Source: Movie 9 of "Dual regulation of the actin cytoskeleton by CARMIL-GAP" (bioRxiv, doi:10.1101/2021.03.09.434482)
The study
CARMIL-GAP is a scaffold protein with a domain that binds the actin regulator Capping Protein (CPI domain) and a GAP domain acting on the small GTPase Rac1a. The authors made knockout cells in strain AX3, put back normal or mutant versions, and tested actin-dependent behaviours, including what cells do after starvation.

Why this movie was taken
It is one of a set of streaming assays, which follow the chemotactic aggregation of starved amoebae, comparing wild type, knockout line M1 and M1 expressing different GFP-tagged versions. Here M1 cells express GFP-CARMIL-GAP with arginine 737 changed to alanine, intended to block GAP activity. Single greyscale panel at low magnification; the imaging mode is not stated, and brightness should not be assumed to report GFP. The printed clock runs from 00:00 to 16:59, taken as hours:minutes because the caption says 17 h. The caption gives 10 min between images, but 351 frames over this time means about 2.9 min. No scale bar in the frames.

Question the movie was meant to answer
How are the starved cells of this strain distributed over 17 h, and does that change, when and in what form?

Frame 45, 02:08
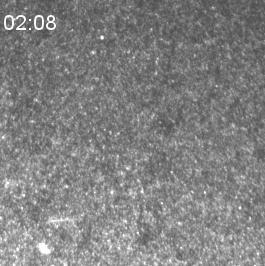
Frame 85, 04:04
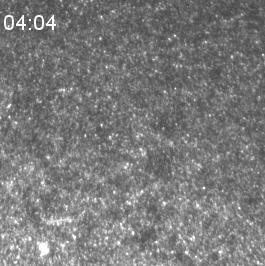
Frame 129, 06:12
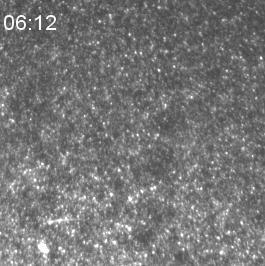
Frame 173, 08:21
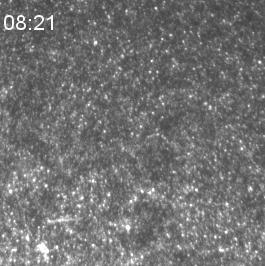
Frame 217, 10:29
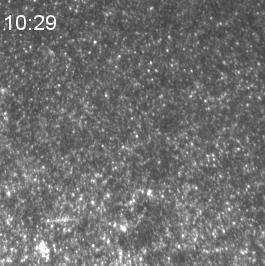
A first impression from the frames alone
Activity waves last to the end without streaming, and their apparent slowing may be an aliased speeding-up. The notes record faint (1-2%) travelling brightness waves through to about 17 h, with an apparent interval rising from about 8 to 17 min, while the frames show no stream or mound. Established: in normal development cAMP wave intervals generally shorten as aggregation proceeds. With one image per 2.9 min, a true shortening from about 4.5 to 3.5 min would look like this lengthening. Inference: signalling may mature nearly normally while cells fail to turn it into net displacement. The alternative is relay that really slows and fails. The two readings put the R737A fault in different places: turning the signal into movement, or the relay itself.

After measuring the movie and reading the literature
Waves in mutant lawn probably really slow down
In the one movie of starved amoebae carrying a GAP-dead CARMIL-GAP, faint waves cross the lawn for 17 hours, and because the lawn creeps toward where the waves come from in 8 of 8 time windows, their slowing from about 8 to 17 minutes is probably real and not a sampling illusion hiding a speed-up.

First, what could not be tested: no movie was taken fast enough to read the interval directly, there is no cAMP reporter, and each strain has one movie. The cause of the slowing is therefore open.

What is seen: the GAP-dead lawn carries travelling waves to the end without streaming. Their interval lengthens in 7 of 7 successive windows, from 8.2 to 17.7 min, at about 2% amplitude and above shuffled controls. The first reader's measurement holds.

The proposed explanation, a speed-up from 4.5 to 3.5 min folded back by sampling every 2.9 min, was a sensible worry, and it does happen in this data set. In wild type and mid-stage rescue, waves seem to run inward while cells also move inward; this reveals true intervals near 5 min. So the test can recognise aliasing.

In R737A the result is opposite. The lawn creeps toward the apparent wave source in 8 of 8 windows (-0.42 to -0.79 with mean drift removed, no null as low). The CPI mutant, with visible centres and outward waves, gives the same sign (-0.87). Static simulated cells hardly move, and the sign follows time order. First-order aliasing is refuted for this movie. Two other time-arrow tests, waveform asymmetry and front divergence, were inconclusive. A fold near 2.1-2.5 min cannot be excluded by direction, but it too lengthens and exceeds the known firing limit.

For the biology: normal lawns accelerate to about 4 min, and collective movement needs intervals below about 4.5 min. Here activity starts and then slows, while drift is about 0.006-0.029 px per frame against 0.10 in the CPI mutant. Slow relay plus weak chemotaxis would fit, and actin inhibition is known to lengthen these waves, but neither is shown.

Several measurements limit the claim. The knockout lengthens too (8.8 to 13.4 min where direction is tested), but its start sits at the sampling limit and gives no sign. The CPI mutant streams with 13-16 min waves. The full rescue also lengthens late, from 5.3 to 7.5 min or more. Slowing is thus not specific to GAP loss and not enough to block streaming; ageing or plate conditions remain about as likely a cause.

The source paper passages, Figure 6, Figure S6 and the published version report streams, CAR1 and cell speed, but no wave timing. Next: imaging every 10-20 s with a cAMP reporter, strains in parallel and density matched.

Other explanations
1. Aliased shortening, 4.5 to 3.5 min (the finding's headline): predicts drift along the apparent wave, as WT and mid rescue show; 0 of 8 R737A windows do. About 4%.
2. Second-order alias (true about 2.1 to 2.5 min): direction cannot exclude it, but it also lengthens and is faster than the 3-4 min maximum firing rate in PMC10027319; responses attenuate below 3 min in PMC4938087. About 4%.
3. Normal signal, only movement broken: contradicted by the slowing itself; a separate motility defect can coexist. About 15% as main cause.
4. Plate conditions or ageing (drying, depletion, density) slow any long-running lawn: not excluded, and supported by the late rescue. About 40% as cause.
5. Flicker or stage drift: flicker removed, travelling phase patterns, mean-removed test. About 1%.
6. Wrong clock (caption says 10 min): rescales minutes, not direction of change.

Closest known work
Nearest: PMC4938087 (opened, passages). Latrunculin lengthens optical-density wave interval from about 6 to 7.4 min, and cAMP pulses dose-dependently. Same: disturbed actin, slower waves. Left as new: a progressive lengthening to about 17 min over 17 h in a Rac-GAP-dead mutant lawn, in one movie.
PMC2323234 (opened, passages): over 2,000 mutant clones, normal waves accelerate to about 4.2 min, narrow spread; no progressive lengthening in passages read.
PMC10027319 (opened, passages): waves accelerate to 3-4 min; collective migration needs under about 4.5 min. Differs: normal cells, optogenetics.
PMC13676897 (opened, passages): pikG null neither streams nor oscillates regularly; R737A keeps waves.
PMC10865387 (opened, passages): about 6 min normal interval.
PMC9270954 (opened, passages): published version, no wave analysis found.
PMC3675359, PMC1914345 (Rac GEFs): search openings only, not opened.

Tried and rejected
Inconclusive or adverse measurements. Waveform asymmetry as a time arrow: biphase stays near 180 degrees, its sign flips in R737A after frame 150 and also within CPI and KO. Wave-vector divergence skew: near zero in all three movies tested, with inconsistent sign even in the calibrating one. KO: waves appear at the sampling limit (0.497-0.5 cycle/frame), so its 5.9 min start cannot be read as lengthening or shortening; drift gave no sign in frames 161-200 (+0.02, +0.06) and only -0.20 from frame 191, with 3.9% of nulls as low. CPI: lower-left core appears weakly inward in frames 281-340 (35-44% outward), and signal before frame 173 is near shuffled level. WT and rescue: several windows hit the 0.485 frequency cap and have no usable direction; early rescue signal weak. Dust and scratch as stage reference: contaminated by moving cells. One shuffle gave +0.56, explained by net time order over 16 repeats.
Could not be run: fast imaging, cAMP reporter, single-cell tracking at this density, repeat movies.

